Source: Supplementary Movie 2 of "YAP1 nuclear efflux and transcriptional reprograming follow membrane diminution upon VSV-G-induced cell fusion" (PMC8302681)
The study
The authors make cultured cells express VSV-G, a viral fusion protein (fusogen), and wash them for 5-10 s with an isotonic low-pH buffer (pH 5.5-6.0) that triggers it to fuse the plasma membranes of adjacent cells. They ask whether cell fusion by itself, without tissue signals, changes cell structure and gene expression.

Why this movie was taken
It is part of the basic description of the fusion system. Cells expressing VSV-G and the plasma membrane marker mEmerald-GPI (shown in cyan/blue, brighter where there is more signal) were washed with the buffer before imaging. The cell line is not named for this movie; most of the paper's experiments use human SUM-159 breast cancer cells. Single panel, lattice light-sheet microscopy, one volume every 30 s for 33 min (67 frames; printed clock 0.0 to 33.0 min). The delay between the wash and the first frame is not stated. Scale bar 10 µm.

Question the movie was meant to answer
What does the plasma membrane do after the trigger, where between and over the cells, and when?

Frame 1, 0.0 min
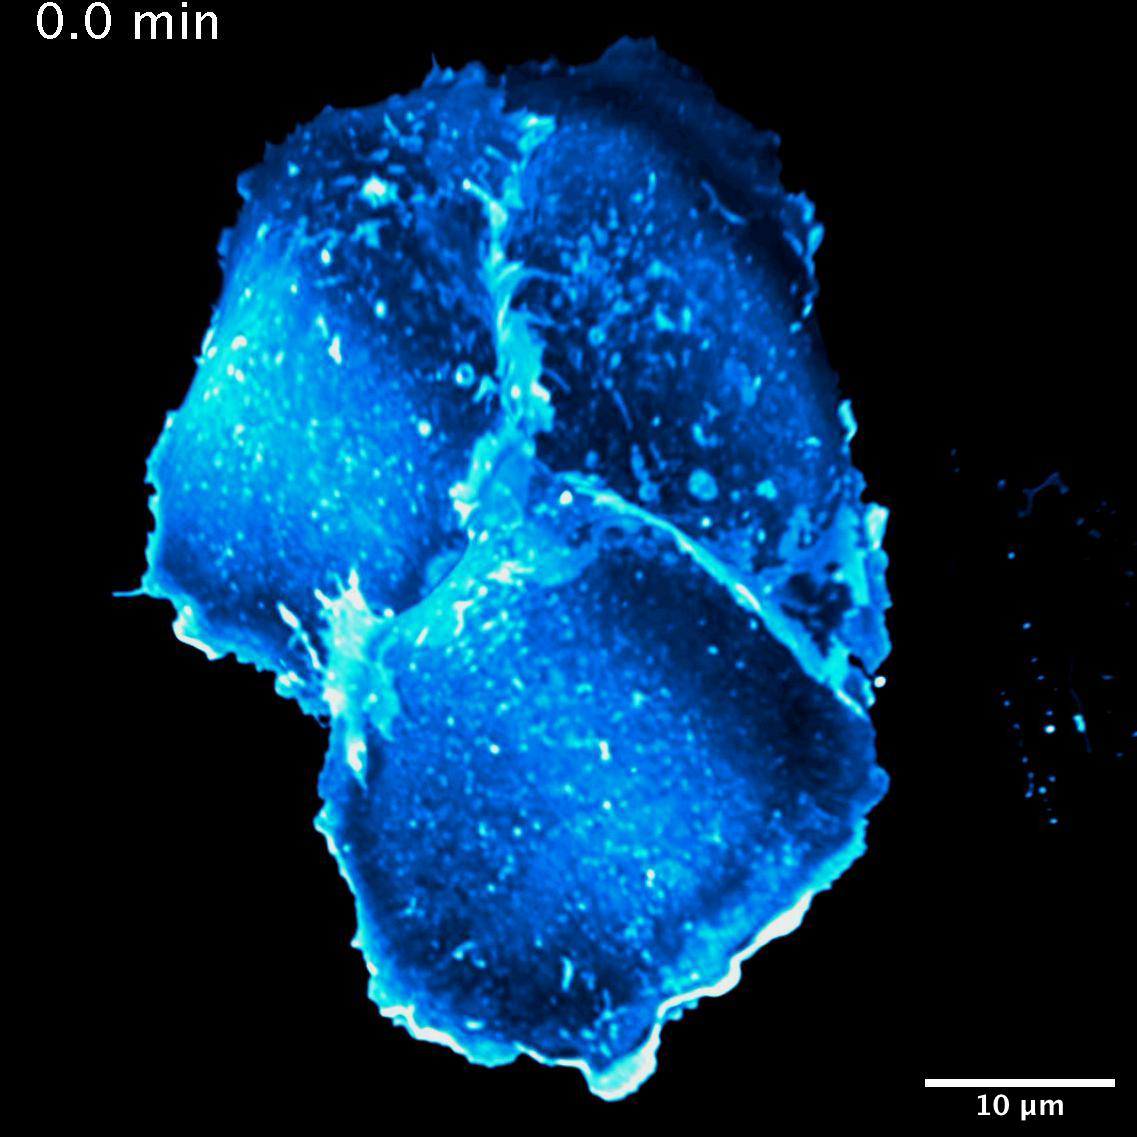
Three cultured cells lie pressed together, each still outlined by its own plasma membrane, and the experiment asks how those membranes become one. VSV-G on their surfaces is a trimer that, from other work, refolds at low pH: its fusion loops insert into the apposing membrane, and the folding back pulls the two bilayers together until a pore opens. Fusion therefore needs close cell-cell contact, and the short acid wash should trigger many contacts almost at once. mEmerald-GPI, held in the outer leaflet by a lipid anchor, reports where membrane is and how much is stacked or folded there.

At clock zero the boundaries among the three cells remain long, bright seams meeting near the middle of the group. Two apposed membranes, plus overlapping lamellae and finger-like protrusions, probably account for that brightness; the fingers are clearest at the outer notch where the left and lower cells meet. Free margins carry ruffles, strongest along the lower cell, and small puncta and short projections dot the surfaces, some perhaps endocytic vesicles. The cells thus look spread and structurally separate. However, small pores could already have opened, since the wash came earlier and a membrane marker does not show cytoplasmic mixing.

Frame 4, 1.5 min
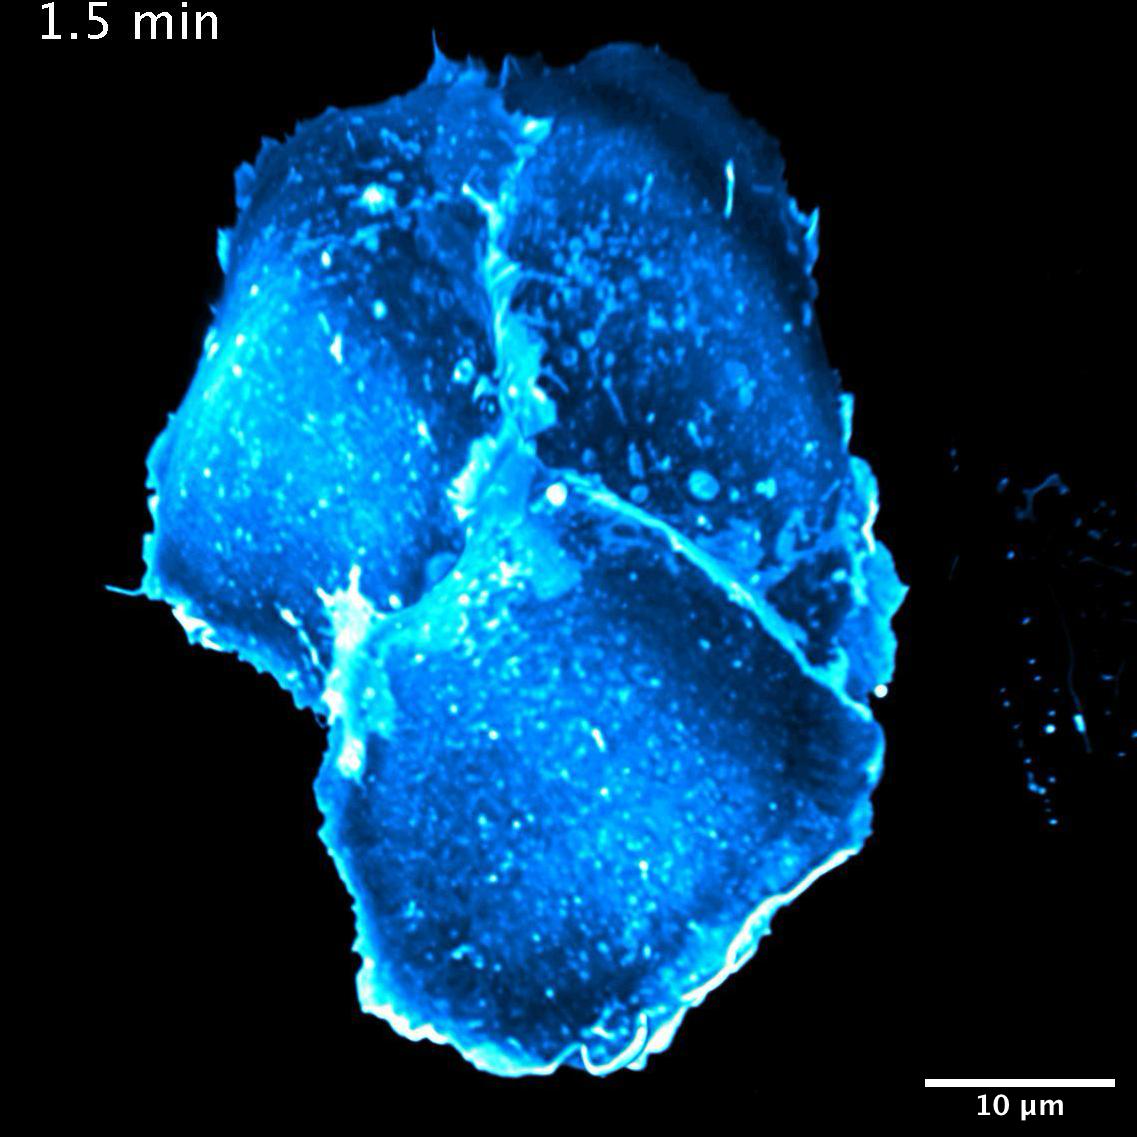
The cells keep remodelling their free edges with actin while the contacts between them hold, so fusion has not yet reorganised the membrane on a visible scale. All three seams stay continuous and bright along the same paths. If VSV-G has opened pores, they are probably still too small, or too confined by cortex and adhesions, to clear the double membrane between neighbours.

The margins move within tens of seconds. The upper right cell pushes a thin lamella outward by about a micrometre beside the outer end of its seam with the lower cell. The rounded bulge on the lower cell's far edge folds back into a curved ruffle. Such turnover is ordinary for spread cells and need not be a response to fusion.

One candidate for local change is the punctum beside the three-cell junction, which swells into a larger, rounder body. It could be a bleb, a vesicle or gathered membrane; its position alone does not make it a fusion site.

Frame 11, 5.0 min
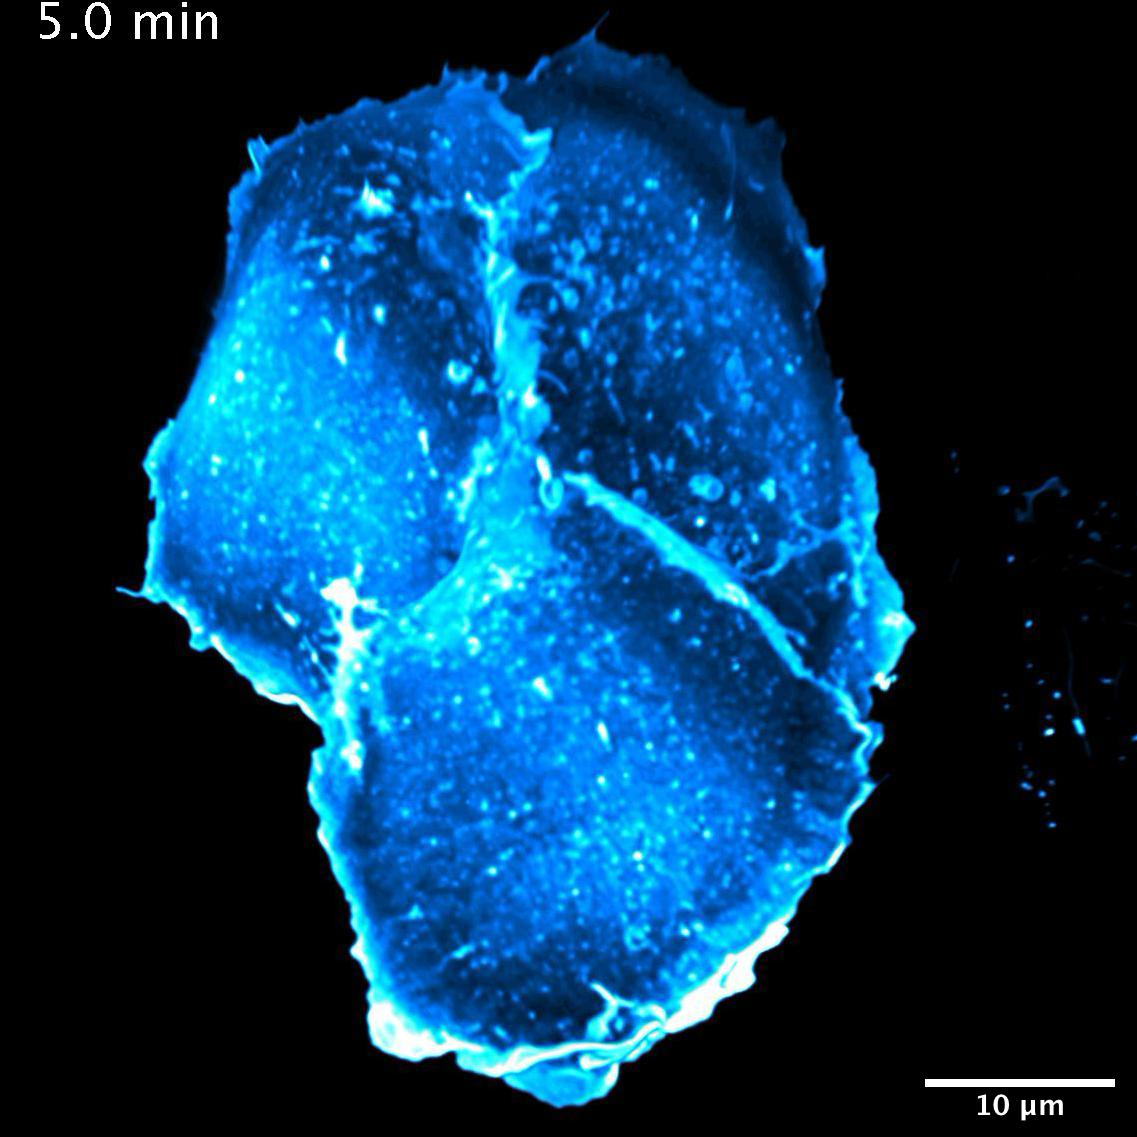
The left and lower cells have probably begun to fuse by five minutes, beneath a boundary that still looks closed from above. In the study's companion side view of these cells, the double membrane between those two is unbroken to 3.5 min and parts in its lower half from about 4.0 min, while their upper surfaces still meet in a cleft. A pore growing under an intact roof would produce this. Thin lamellae beneath the contacts fade over the same minutes, most clearly the pale lobe near the three-cell junction, so overlap at the base is lost early.

The contact between the upper right and lower cells keeps its path, but its middle broadens to nearly 2 µm, as expected if the paired membranes tilt or slacken. The body at the three-cell junction becomes irregular and then a hollow loop, which favours a membrane fold or vesicle over a solid clump.

Most movement is at the lower cell's free edge: ruffles thicken and fold back, then a thin lamella advances about 1.5 µm beyond them in the last minute. Actin polymerisation probably drives this, while folding stacks mEmerald-GPI into brighter ridges.

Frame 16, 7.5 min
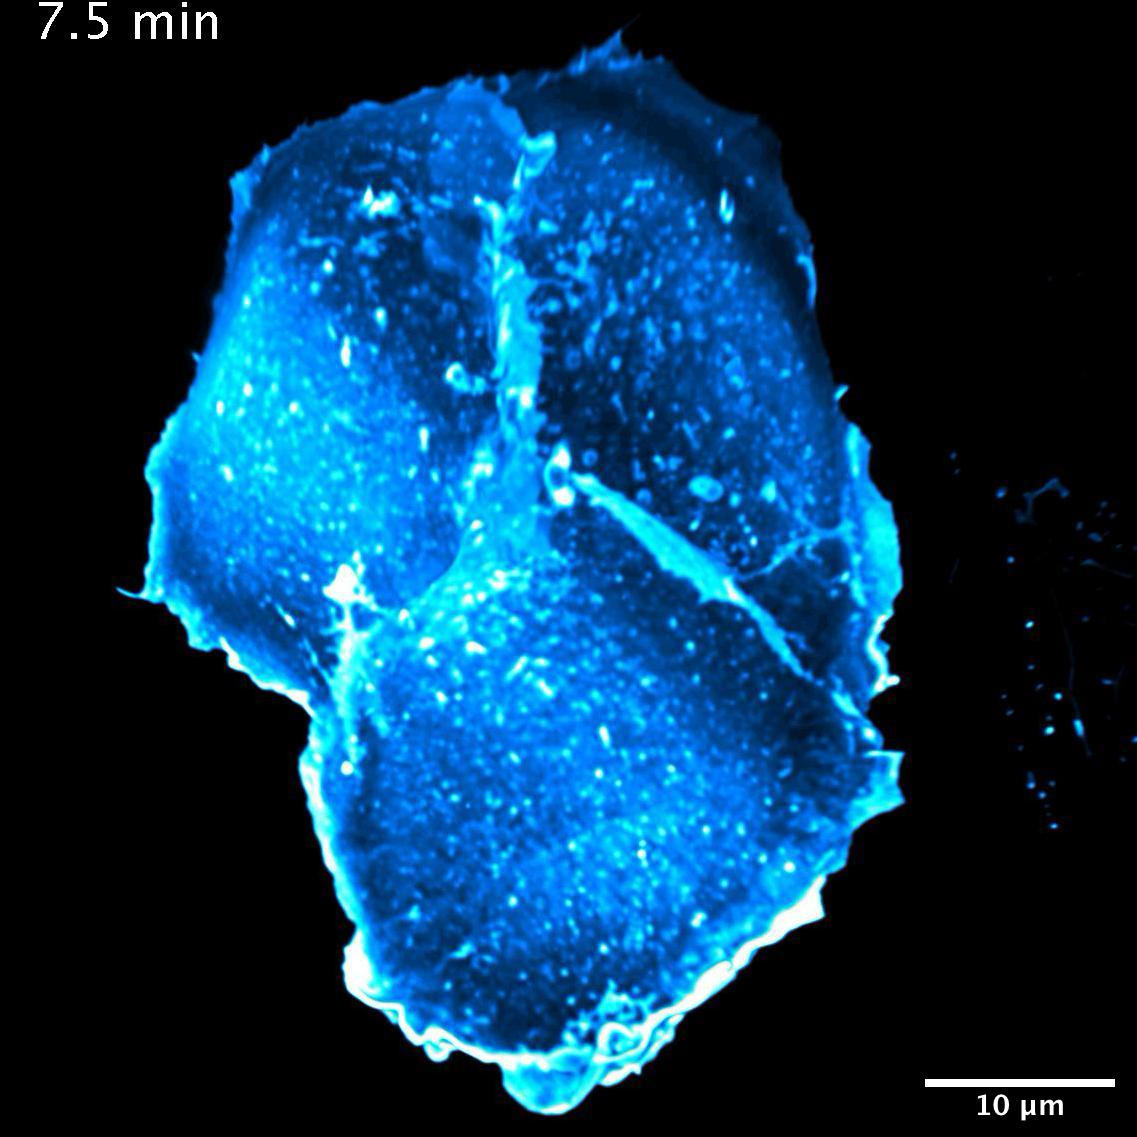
The opening between the left and lower cells is widening from below. In the companion side view it is clear from 5.5 to 7.5 min: the upper part of the double membrane hangs from the roof with a free lower edge, and a stub remains on the floor. Their boundary can still be traced from above because that view adds the hanging part to the roof. A growing fusion pore explains such a hole inside a contact, whereas cells sliding apart would leave two separate walls.

The contact between the upper right and lower cells may also be opening at its inner end: the looped membrane there brightens and shifts about a micrometre outward with the tip of the seam, leaving a dim gap before the upper seam. Its middle is now a flat band about 2 µm wide.

Short ridges begin to replace puncta on the lower cell beside its boundary with the left cell, perhaps as freed membrane spreads or ruffles. The finger-like folds at the notch shrink. At the free edge the lower cell extends a pointed lamella 1-2 µm, probably ordinary actin-driven turnover.

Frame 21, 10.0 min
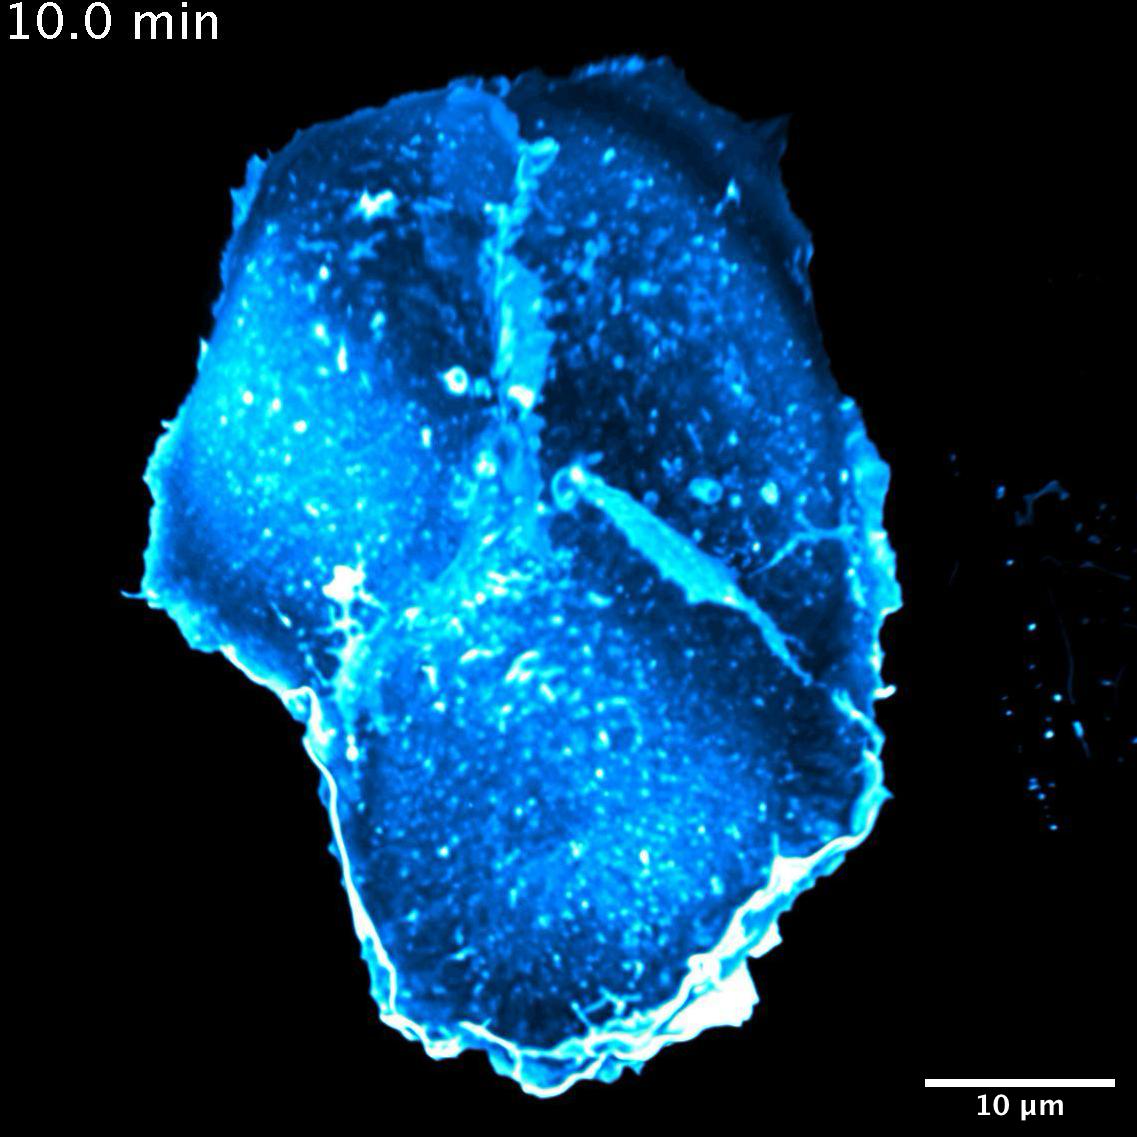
The left and upper right cells now probably open to each other too, again from below. In the companion side view, the septum in the section that best fits the upper seam thins at its base from about 7.5 min and hangs clear of the floor by about 9 min. A wall that loses its lower anchorage can lean, and from above a leaning curtain would look like a flat band. This probably explains why the middle of the upper seam widens while its inner stretch dims, and why the band between the upper right and lower cells broadens from about 2.0 to 2.3 µm.

That second contact breaks near its outer end at about 8.5-9 min, leaving a short stub on the free margin, while the gap at its inner end widens little. Between the left and lower cells, strands cross the opening again in some volumes, so it does not clear smoothly; from above the step in signal softens and the folds at the notch fade.

The lower cell's flank by this notch retracts 1-2 µm into a smooth, bright fold, probably through actomyosin contraction, while its opposite flank throws out a large ruffle.

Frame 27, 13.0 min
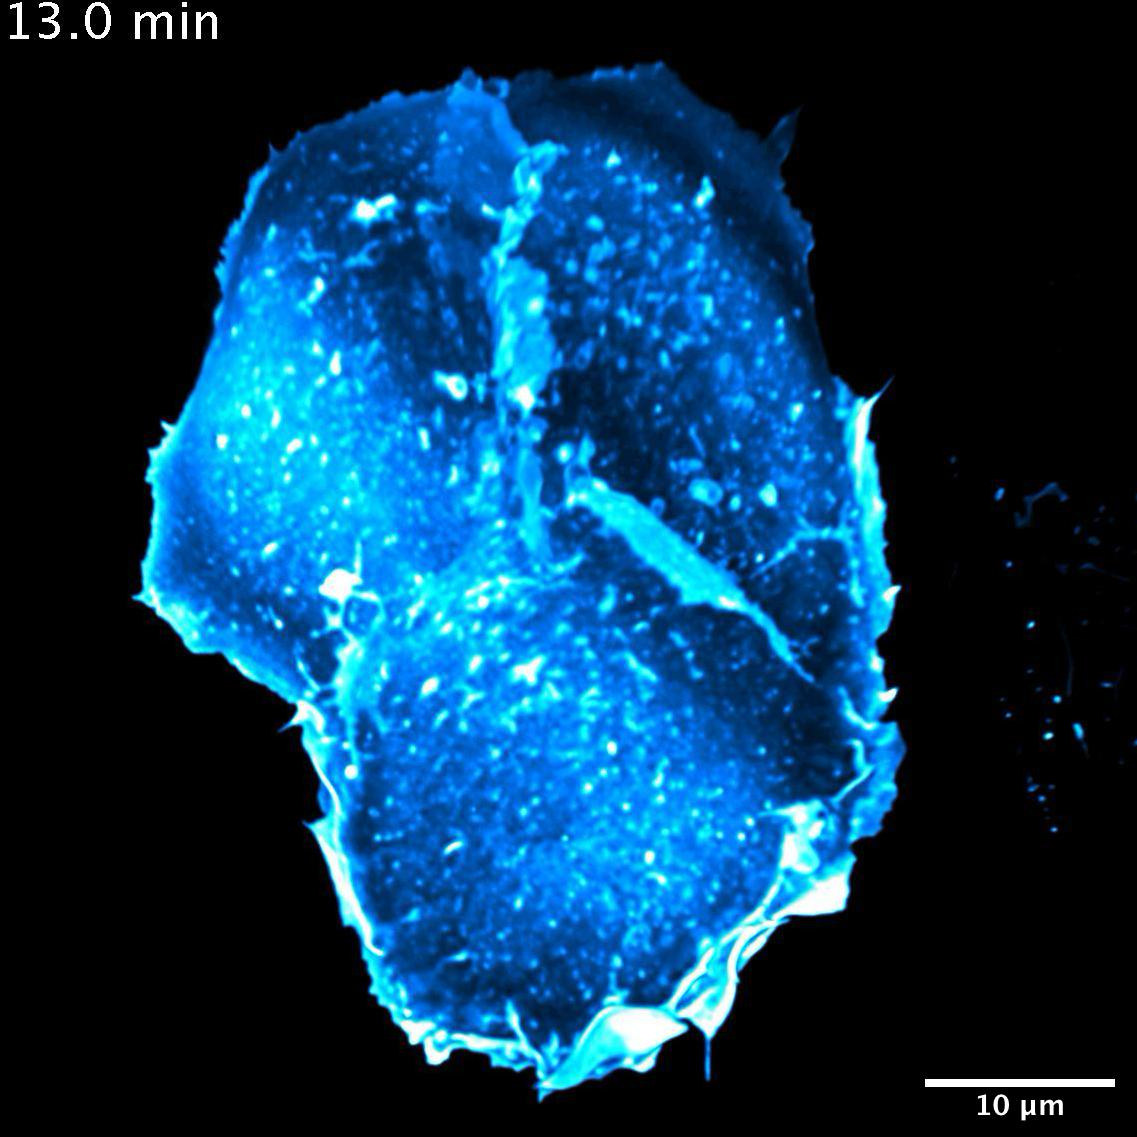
The left and lower cells lose the line between them, as expected once a wide opening lets their upper surfaces merge. The step in signal along their boundary has fallen strongly and its edge can no longer be traced over most of its length by about 11.5 min; only a knot and fine strands remain near the notch. In the companion side view, what is left of their septum hangs as a shortening flap above a low stub, with open interior between. This makes fusion much more likely than simple loss of overlap, although a membrane marker does not itself show shared cytoplasm.

Between the upper right and lower cells the band stays a little over 2 µm wide, the loop at its inner tip breaks into small bodies, and the gap near its outer end persists, leaving the stub on the margin. The inner part of the upper seam narrows to a strand ending near the former three-way corner, so membrane there is being cleared or gathered.

From about 11 min the lower cell pushes a new lamella 2-3 µm out near the broken seam end, while its large ruffle refolds. The flank that had retracted protrudes again, pointing to reversible actin-driven turnover.

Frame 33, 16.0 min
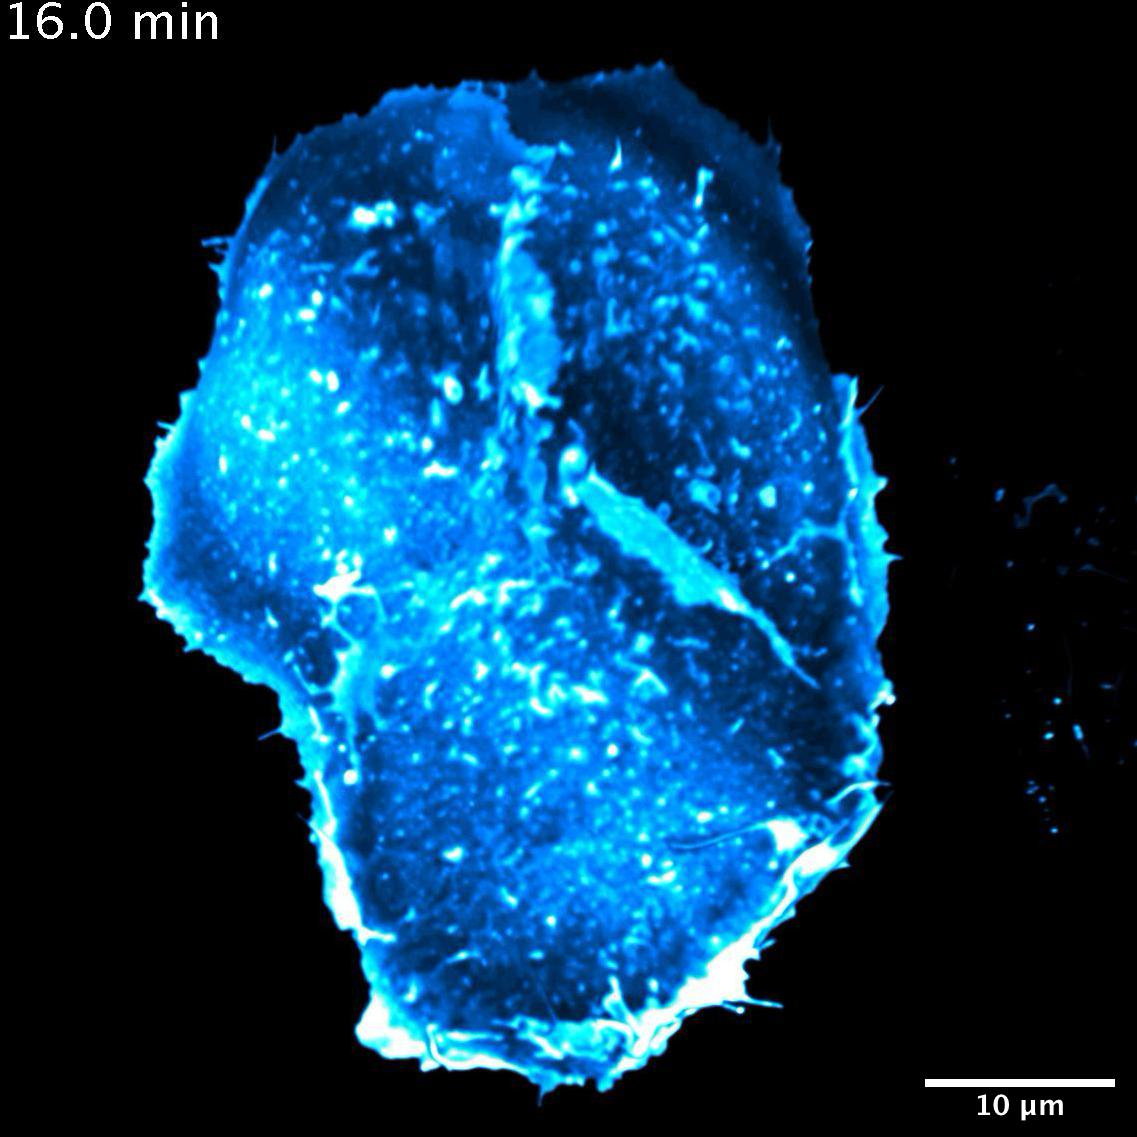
The left and lower cells now share one continuous roof. In the companion side view the last hanging flap of their septum is drawn into the roof by about 15 min, leaving a smooth saddle above and a low membrane stub on the floor. From above the surface runs across their old boundary, with only strands near the notch.

The other two contacts keep large remnants. The septum assigned to the upper seam still hangs from the roof with its lower quarter to third open, and the flat band between the upper right and lower cells broadens to about 2.7 µm, probably another leaning curtain rather than a complete wall. Its inner tip carries a rounded knob, and the stub beyond its outer gap merges into the margin, so both ends are now free. The inner strand of the upper seam fades and fragments.

Small puncta on the lower and left cells grow into short ridges, perhaps because membrane from the lost septum becomes surplus, or because acid or light provokes ruffling. The lower cell's recent lamella draws back 1-2 µm by about 14.5 min and its ruffles collapse into a dense ridge with thin processes, probably filopodia or retraction fibres.

